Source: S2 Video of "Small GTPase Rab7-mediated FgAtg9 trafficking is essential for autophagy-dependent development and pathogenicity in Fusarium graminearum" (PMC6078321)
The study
The authors study FgAtg9, the Atg9 homologue of the wheat head blight fungus Fusarium graminearum. Atg9 is a membrane protein that spans the membrane several times and is involved in autophagy. They ask where it is in the cell, how it moves and what it does.

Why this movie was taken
It is the DMSO control of a set in which freshly harvested mycelia were treated with DMSO, latrunculin A (actin inhibitor, 10 µM) or nocodazole (microtubule-destabilising agent, 100 µM). Green is GFP fused to the N-terminus of FgAtg9, expressed from the ToxA promoter; the strain is presumably wild type PH-1, but this is not stated for the movie. The grey background showing the hypha outline is probably transmitted light (not stated). Single panel, live laser scanning confocal imaging, 60 frames; printed clock runs from 0.179 s to 58.308 s, about 1 s per frame. Scale bar 5 µm.

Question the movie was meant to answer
How does the GFP-FgAtg9 signal behave over about one minute in a hypha given DMSO only, as a reference for the drug treatments?

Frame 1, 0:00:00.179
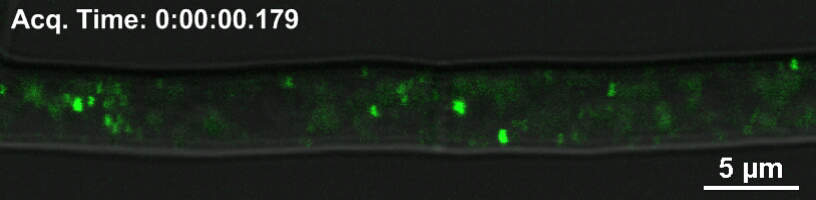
This hypha, a walled tube about 4 µm wide, carries FgAtg9 mainly in discrete membrane structures. In yeast and other eukaryotes, Atg9 travels on small Golgi-derived vesicles that seed the growing autophagosome, and it acts as a scramblase that moves lipids between the two leaflets of the membrane. Because the protein is anchored in membrane, GFP-FgAtg9 follows the compartments that carry it. In filamentous fungi, kinesins and dynein haul many such organelles along microtubules running lengthwise, while actin and myosin support shorter movements and tip secretion. The drug-treated companions ask which track FgAtg9 carriers need; this DMSO hypha sets their normal behaviour.

At the start, a few very bright puncta, roughly half a micrometre across, lie among many dimmer ones, both deep in the cytoplasm and near the cell edge. Close up, one strong punctum sits beside a loose cluster of weaker ones, so the compartments probably differ in FgAtg9 load, or the brightest are several vesicles packed together below the resolution limit. Fainter, wider patches may be larger endomembranes or carriers out of focus. Expression from the ToxA promoter may exceed native levels and exaggerate some pools. A single frame cannot show which puncta move.

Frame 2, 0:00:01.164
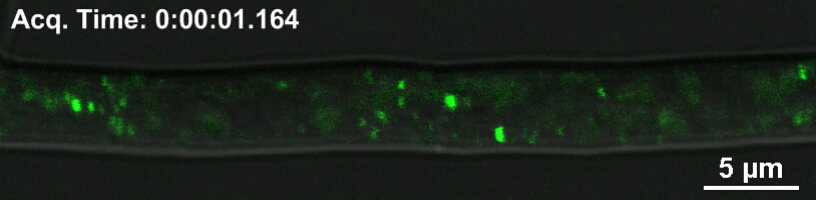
FgAtg9 compartments are already moving, but not all in the same way. Of the brightest ones, a large punctum in mid-hypha shifts about half a micrometre, obliquely along the cell axis, and the one near the cell edge moves about 0.2 µm, while the strong punctum beside the loose cluster hardly moves. Because the hyphal wall stays put and neighbouring compartments are displaced by different amounts, drift of the whole cell or uniform cytoplasmic flow cannot explain this.

The dimmer carriers rearrange more. Around the mid-hypha punctum, a faint pair becomes two sharper spots and further small spots appear nearby, probably as carriers move sideways or into the focal plane. With a second between frames, their identities cannot be matched reliably.

Half a micrometre per second is slower than typical long motor-driven runs in other fungal hyphae, often 1 to 3 µm/s. Short or interrupted motor pulls, or diffusion in crowded cytoplasm, would fit equally well.

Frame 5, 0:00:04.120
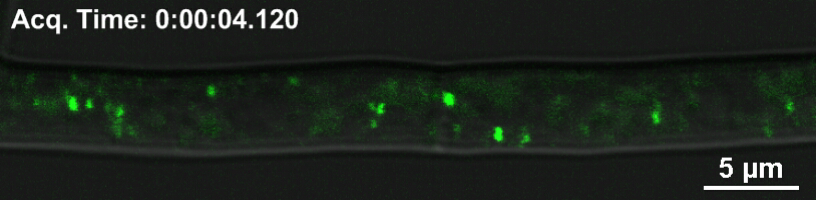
FgAtg9 carriers now split into a parked set and a mobile set. The three brightest puncta stay within about 0.2 µm over three seconds, so the earlier half-micrometre shift of the mid-hypha one was a brief step, not the start of a run. They may be tethered, docked on larger organelles, or simply too bulky to diffuse far in crowded cytoplasm.

A dimmer carrier appears to travel lengthwise from near the loose cluster toward mid-hypha, covering about 2.6 µm in two nearly equal steps, or roughly 1.3 µm/s. If this is the same carrier throughout, its steady speed and direction favour motor transport over diffusion. It matches microtubule-based runs in other fungi, but myosin on actin is not excluded.

Beyond the edge punctum, a diffuse patch gains a compact bright spot as a small spot about 3 µm away vanishes. That could be a fast delivery, or two unrelated carriers changing focus.

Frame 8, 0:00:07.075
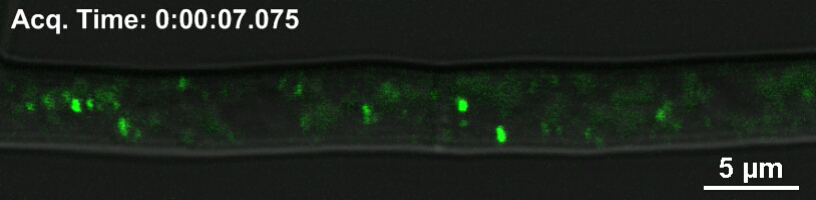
FgAtg9 carriers switch between pausing and moving, so the "parked" set from the last note is not a fixed class. The large mid-hypha punctum stays almost still for two seconds, then jumps about 0.6 µm obliquely. This retraces its first step in reverse and brings it back to within about 0.2 µm of where it began. Its heavy load does not stop it moving, and intermittent motor engagement would explain stop-and-go, though release from a tether, crowding or brief cytoplasmic movement could contribute.

The strong punctum by the loose cluster stays put, and a dimmer companion keeps about 0.8 µm from it, suggesting a shared tether or host organelle. The edge punctum only jitters by 0.2–0.3 µm.

Between this cluster and mid-hypha, a carrier pauses for two seconds, then may jump 1.5 µm back toward the cluster. A faint spot was already near its endpoint, so this could instead be one carrier leaving focus and another brightening.

The bright spot beyond the edge punctum is lost within a second, so any delivery there did not lead to lasting accumulation in this plane.

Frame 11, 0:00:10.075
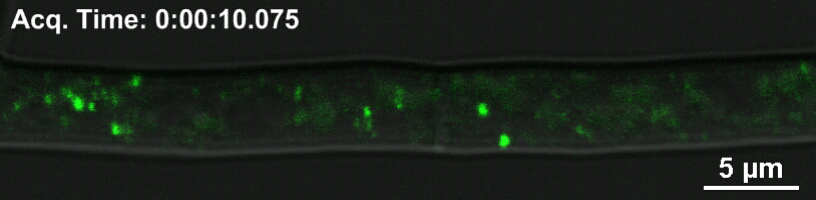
A FgAtg9 carrier makes the clearest run so far along the cell cortex. A well-isolated spot just inside the wall shifts about 0.3 µm, then 1.6 µm, then 0.6 µm, covering roughly 2.4 µm toward the loose cluster. Few similar spots lie along its path, so its identity is safer than in the earlier candidate runs. Its speeding up and slowing down with direction held suggests a motor on a lengthwise track, probably a microtubule, though cortical actin remains possible.

The large mid-hypha punctum moves the opposite way, about 1.1 µm in uneven steps, so its jumps can add up to net transport. A faint line crossing the hypha between these two carriers may be a septum, so their opposite directions alone do not exclude local flow. However, the cluster's strong punctum and its companion hold still while the cortical carrier approaches, arguing for individual transport.

The edge punctum steps about 0.4 µm toward the wall, then stays there.

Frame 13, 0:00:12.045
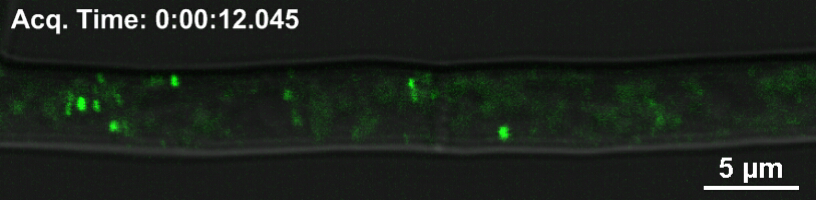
FgAtg9 carriers can reverse. The cortical carrier that ran toward the loose cluster now heads back, moving about 0.6 µm and then 1.4 µm away along the same strip of cytoplasm just inside the wall. If this is still the same spot, as its isolation suggests, one compartment can probably engage opposing motors. In other fungi, kinesin and dynein alternate on microtubules, though a myosin switching between actin cables is also possible. Local flow is unlikely, because the cluster's strong punctum and companion stay within about 0.4 µm and keep their spacing.

The large mid-hypha punctum, after shifting about 0.7 µm in its earlier direction, fades almost completely within two seconds. Such speed suggests that it leaves the focal plane, rather than FgAtg9 being degraded or dispersed.

The edge punctum drifts about 0.4 µm back from the wall, so its apparent stop there was temporary. A spot sharpens near the presumed septum but is not seen to cross it.

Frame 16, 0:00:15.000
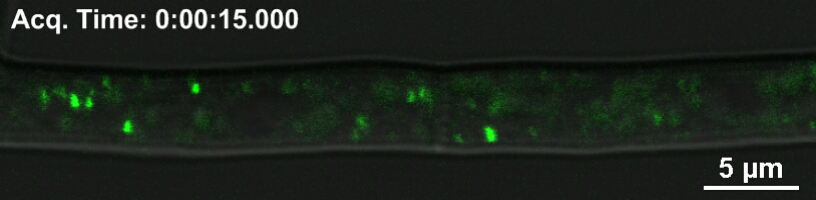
The cortical FgAtg9 carrier reverses a second time, so its motion is a shuttle rather than delivery to one place. It continues away from the loose cluster by about 1.7 µm, angling about 0.6 µm deeper from the wall, slows to 0.7 µm in the next second, then turns back about 1.2 µm. Including the previous steps, the outward run covered more than 4 µm, too far and too consistent in direction for simple diffusion. Repeated turns again fit alternating opposing motors or track switching, though the frames do not separate these.

A second carrier, between the cluster and the opposite wall, sharpens and creeps outward about 0.7 µm. In the last second it moves outward as the cortical carrier returns, which argues against shared flow.

The cluster's strong punctum and its companion drift about 0.4 µm together, with their spacing kept near 0.8 µm, supporting a common host or tether. The edge punctum pauses for two seconds, then steps about 0.7 µm toward the presumed septum without reaching it.

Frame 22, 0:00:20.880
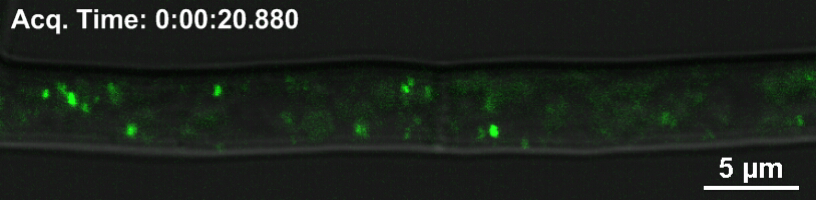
The cortical FgAtg9 carrier keeps shuttling rather than delivering to one place. It continues about 1 µm toward the loose cluster, pauses for a second, then turns outward by 0.6 µm. It then fades into faint spots and a compact spot appears about 1.3 µm further out. If this is the same carrier, it has reversed a third time, but the gap makes its identity less certain. Alternating motors remain the best explanation.

Other carriers look confined. The edge punctum goes about 0.5 µm toward the presumed septum and returns, and the carrier between the cluster and the opposite wall stays within about 0.6 µm, so its earlier outward creep was not the start of a run. The cluster's companion swings part-way around the strong punctum at roughly constant spacing, as a tether or shared host would allow.

Beside the septum, a close pair separates from about 0.6 to 1.2 µm without crossing it. One member ends as a doublet, though fission cannot be distinguished from two neighbouring vesicles becoming resolvable.

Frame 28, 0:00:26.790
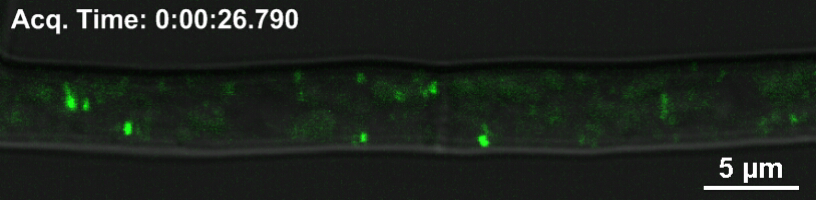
Local confinement now dominates, with no clear long run, and FgAtg9 carriers explore small territories instead. The edge punctum moves about 0.6 µm toward the presumed septum in two seconds, then settles about 0.8 µm closer to the wall over the last three. There it lies just inside the wall, with faint signal trailing inward that could be a neighbouring vesicle. Switching of cortical tracks or tethers would fit, and diffusion could too over such distances; secretion cannot be inferred.

The cortical carrier creeps about 0.4 µm toward the loose cluster, then vanishes within a second, most likely out of focus.

Beside the septum, the outer pair member dims as the spot nearest the septum brightens. This could be a fast 1.3 µm transfer or a focus change. The spot then hovers for three seconds without crossing.

The cluster's strong punctum stays within about 0.2 µm, its companion still roughly 0.8 µm away, strengthening the case for anchoring.

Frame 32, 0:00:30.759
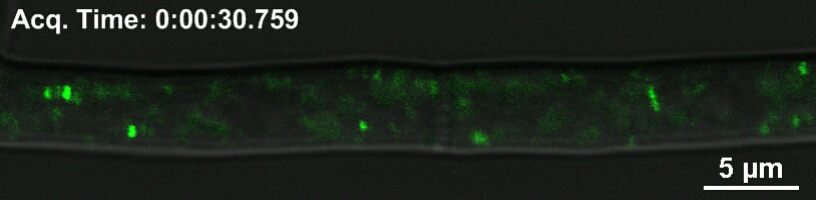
FgAtg9 sits in elongated structures as well as round puncta. Well beyond the edge punctum, a streak running across the hypha sharpens and shifts about 0.6 µm toward the presumed septum, most of it in the last second, reaching about 1.3 µm long. It could be a tubule, a row of unresolved vesicles, or one carrier moving during the scan; its persistence makes the last less likely.

The strong punctum's association with its companion looks less stable than I suggested. Its oblique extension disappears within two seconds, the companion dims, and the punctum creeps about 0.5 µm toward the nearer wall. A different spot closes from about 1.5 to 1 µm on its other side, so neighbours may come and go around a slowly moving host, with focus changes contributing.

The edge punctum steps about 0.6 µm toward the septum and off the wall, settles back near the wall, then dims abruptly. The septum-side spot also fades without crossing. Loss of focus explains both better than FgAtg9 degradation.

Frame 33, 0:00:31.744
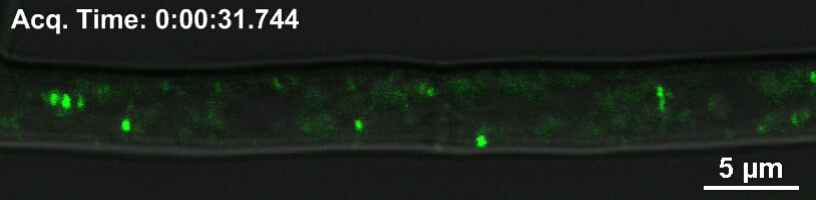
FgAtg9 compartments regroup without a long run. In the loose cluster, the strong punctum moves about 0.5 µm back from the nearer wall, undoing its earlier creep. The neighbour on one side closes from about 1 to 0.65 µm, while a diffuse patch on the other side sharpens into a spot roughly 0.75 µm away. That may be the former companion returning to focus, so its dimming need not have meant that it detached. Neighbours that follow the punctum but change spacing suggest a flexible tether or shared crowded territory rather than a rigid complex.

The edge punctum regains full brightness within about 0.2 µm of where it dimmed. This confirms that it was not degraded or dispersed; a focus shift is the simplest explanation.

The elongated structure keeps its 1.3 µm length but shifts about 0.4 µm away from the presumed septum, with its signal now concentrated towards one end. A row of vesicles or a tubule with uneven FgAtg9 load would fit, and persistence across another second further weakens a scan artefact.

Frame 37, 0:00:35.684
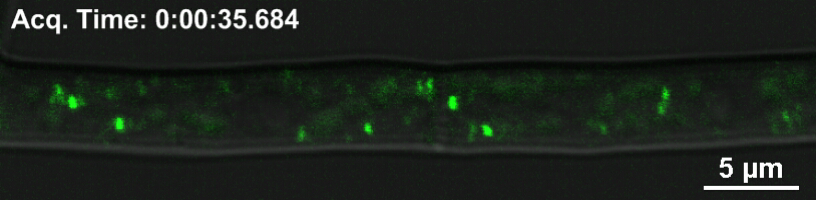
A heavily loaded FgAtg9 compartment appears beside the presumed septum, on the edge punctum's side. It is first seen as a faint spot, then a second later matches the brightest puncta, having shifted only about 0.2 µm. GFP synthesis cannot be that fast, and no equally bright neighbour disappears, so it most likely rose from another depth. Rapid clustering of dim vesicles is less likely. It is not seen crossing the septum.

The edge punctum shifts about 0.3 µm lengthwise, then leaves the wall by about 0.5 µm in small steps. A faint strand briefly links it to dim material that stays within about 1 µm, suggesting a tethered vesicle or a thin membrane extension.

The cluster's strong punctum and one neighbour creep together, still 0.65–0.9 µm apart, while the other neighbour fades. This again suggests a flexible association.

The elongated structure shortens, resolves into two spots, then lengthens again over four seconds. Clustered vesicles fit this better than a stable tubule, though a bending tubule leaving focus remains possible.

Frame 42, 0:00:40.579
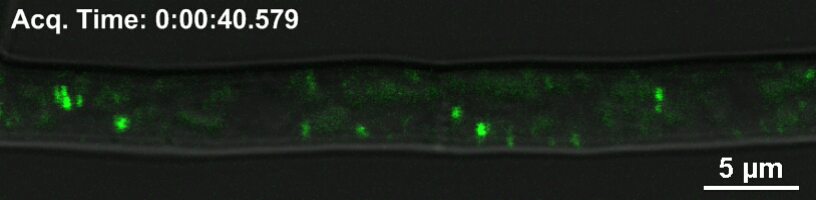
FgAtg9 carriers keep to small territories again, and the brightness changes mostly look like focus changes rather than gain or loss of protein. The edge punctum jitters by 0.2–0.5 µm and ends only about 0.3 µm nearer the presumed septum. Just before that it spreads into a dim, broad patch, then regains a compact, bright core within a second at the same position. A dip out of focus explains this most simply, though a vesicle clump loosening and repacking is possible. The septum-side punctum flickers: it dims over two seconds, brightens most of the way back a second later, then dips and partly recovers again. Such reversible changes also suggest movement in and out of focus. It creeps about 0.5 µm toward the edge punctum's wall without crossing; so slow a drift needs no motor.

In the loose cluster, the strong punctum and a neighbour about 1 µm away draw into one elongated, uneven body, with a small spot alongside. That fits vesicles packing together, and fusion cannot be inferred. The elongated structure further out shrinks to one spot, then becomes a row again, supporting clustered vesicles.

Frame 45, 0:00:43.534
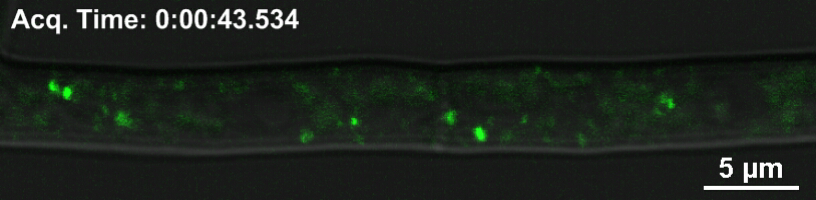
FgAtg9 compartments stay in their small territories, and two of them help separate regrouping from merging. In the loose cluster, the elongated body spreads out and then resolves into two compact spots about 0.8 µm apart. The strong punctum and its neighbour had therefore probably packed together without fusing, as a flexible tether or crowded territory would allow.

The septum-side punctum nearly vanishes for a second, then shines brightly again within about 0.3 µm of its old place and creeps toward the wall without crossing the presumed septum. This is the deepest of its flickers, and its full return again favours a focus change over loss of FgAtg9. Meanwhile the edge punctum steps about 0.7 µm away from the septum and returns over two seconds, ending slightly closer to the wall. Tethered wandering or brief motor pulls would both fit.

The row of spots further out tilts from crosswise to oblique and shifts about 0.5 µm, so clustered vesicles still fit better than a rigid tubule. No carrier makes a clear long run.

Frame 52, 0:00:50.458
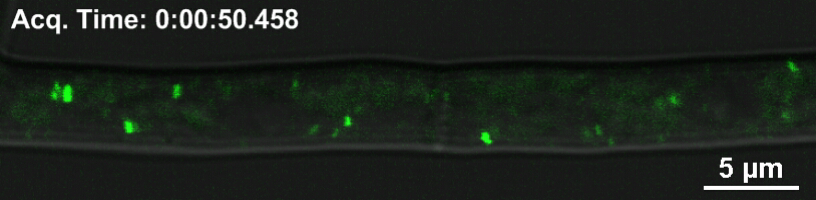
FgAtg9 compartments still wander within small territories, and none makes a clear long run. The edge punctum stays within about 0.6 µm. It moves about 0.25 µm inward, then 0.45 µm back toward the wall in one second, and ends about 0.3 µm farther from the presumed septum. A short extension points wallward, then inward, then wallward again, as expected if a smaller vesicle or flexible membrane tail swings around a tethered body.

The septum-side punctum fades within a second to a blurred trace, then is unseen for about five, with no brightening of the edge punctum to suggest a merger. It has probably left the focal plane. Bleaching is unlikely because its neighbours stay bright. Across the septum, a small spot blurs and dims in the same second but does not disappear: a faint, fuzzy spot stays within about half a micrometre of its old place, brightens briefly after two to three seconds, and sharpens again at the end. A single confined carrier moving in and out of focus fits this best.

The strong punctum and its neighbour close from about 0.8 to 0.55 µm without visibly fusing, which still suggests a flexible association.

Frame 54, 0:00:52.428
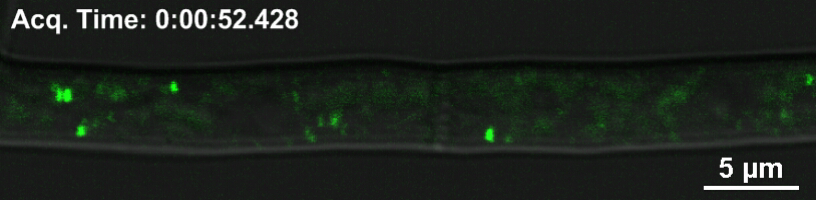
Directed transport returns, and it starts from a confined FgAtg9 compartment. The heavily loaded carrier between the loose cluster and the opposite wall, which first sharpened at about 15 s, had wandered within about 1.2 µm for more than 35 seconds, with no step above 0.6 µm. It now runs lengthwise about 2.5 µm, passing along the wall opposite the strong punctum. Confinement was therefore a reversible state of this compartment, through release from a tether or recruitment of a motor. Its two nearly equal steps (about 1.3 and 1.2 µm) keep a nearly constant distance from that wall, as expected for a motor on one track. A microtubule motor would fit, though actin remains possible, and without knowing the tip direction neither kinesin nor dynein can be named. Faint signal behind it may be a trailing membrane or unrelated small vesicles.

Local flow is unlikely, because a bright spot near the opposite wall shifts only about 0.3 µm. The strong punctum and its neighbour draw into one body, then show as two lobes about 0.4 µm apart, again packing without proven fusion. The edge punctum shifts only about 0.3 µm, with a faint spot now separate, up to 1 µm away. This could be its former tail or a different vesicle.

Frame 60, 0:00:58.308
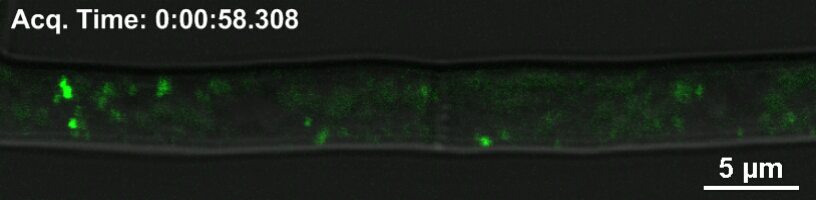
The heavily loaded FgAtg9 carrier reverses in mid-transport. It continues away from the presumed septum by about 1.2 and then 1.0 µm, turns back about 1.3 µm within a second, then slows over three seconds and stops on the other side of the hypha from the strong punctum. Because it is bright and isolated, this reversal is more secure than those of the cortical carrier. Alternating opposing motors or a switch of track would fit; the strong punctum hardly moves, so shared flow would not.

The strong punctum's two lobes, about 0.5 µm apart, swing from lengthwise to oblique without visibly merging, again suggesting a flexible association. The edge punctum wanders, ending about 0.4 µm closer to the wall and dimmer, probably partly out of focus.

The DMSO reference is therefore mostly confined compartments with occasional lengthwise, reversible runs near 1 µm/s. No carrier was clearly seen crossing the presumed septum. This movie alone cannot identify the track; the inhibitor movies must test that.

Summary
FgAtg9 is a membrane protein, so GFP-FgAtg9 reports the compartments that carry it: bright puncta, dimmer spots and diffuse patches. Most compartments wander locally. The strong punctum in the loose cluster and the edge punctum each end only about 1 µm from where they started, as tethering or crowding would allow. Others run lengthwise. A cortical carrier covers about 2.4 µm by 10 s, then reverses (12 and 15 s, perhaps again by 21 s). Local wandering then dominates from about 27 to 50 s. A heavily loaded carrier runs about 2.5 µm by 52 s, continues outward, then turns back and stops by 58 s. It can be followed in every frame from about 12 s. Until 50 s it stayed within about 1.2 µm near the wall opposite the strong punctum, so confinement and transport are interchangeable states of one compartment. Neighbours often stay put during runs, which favours motors over flow. Sudden fading, often reversible, mostly suggests focus changes rather than FgAtg9 degradation.

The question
Partly to clearly answered. In DMSO, GFP-FgAtg9 stays punctate for a minute. Comparing 0.179, 26.790, 40.579 and 58.308 s shows the persistent, confined compartments; the frames leading to 10.075, 12.045 and 15.000 s, and to 52.428 and 58.308 s, show reversible runs at roughly 1–1.7 µm/s. Among the brighter spots that can be linked, the median step is about 0.2 µm per second and about 3% of steps exceed 0.8 µm. Linked in the same way, the companion latrunculin A hypha has no such steps in a minute and a median of 0.1 µm; the nocodazole hypha has about 1% and 0.15 µm. The reference is therefore clearly more mobile than the latrunculin hypha, and somewhat more than the nocodazole one, which suggests that FgAtg9 movement depends strongly on actin. This is one hypha per treatment in one optical plane, sampled each second, so it does not give reliable mobile fractions or speed distributions. The DMSO movie alone cannot tell microtubules from actin. The nutrient-rich companion movie also shows many discrete puncta, but at lower magnification and two-second intervals, so it cannot prove that DMSO is harmless to motility.

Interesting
1. Carriers reverse within about a second, and a confined compartment starts a run. Opposing motors on one compartment, track switching or hitchhiking on another organelle could explain this. In Aspergillus, peroxisomes and Woronin bodies also mostly stay local, make long runs at about 1.7 µm/s and hitchhike on endosomes (PMC9882315), whereas yeast Atg9 vesicles diffuse through the cytoplasm (PMC13534743). I am confident of the late run and reversal, but not of their mechanism. Faster imaging with labelled microtubules, actin and endosomes, plus kinesin, dynein or myosin mutants, would test it.

2. Neighbouring compartments stay roughly 0.5–1 µm apart, draw together and separate again, as around 43 s. They may be tethered vesicles, or share a host organelle or an autophagosome assembly site. The association is moderately secure; its nature is a guess. Super-resolution imaging with Atg8, Golgi and endosome markers would help, as would correlative electron microscopy.

3. A presumed septum crosses the hypha at mid-length, where time-averaged FgAtg9 signal drops. No carrier clearly crosses it, although several hover nearby. Its pore might restrict passage, but one minute in one plane is weak evidence. Septal staining, longer volumetric imaging and photoconversion of FgAtg9 on one side would measure exchange.

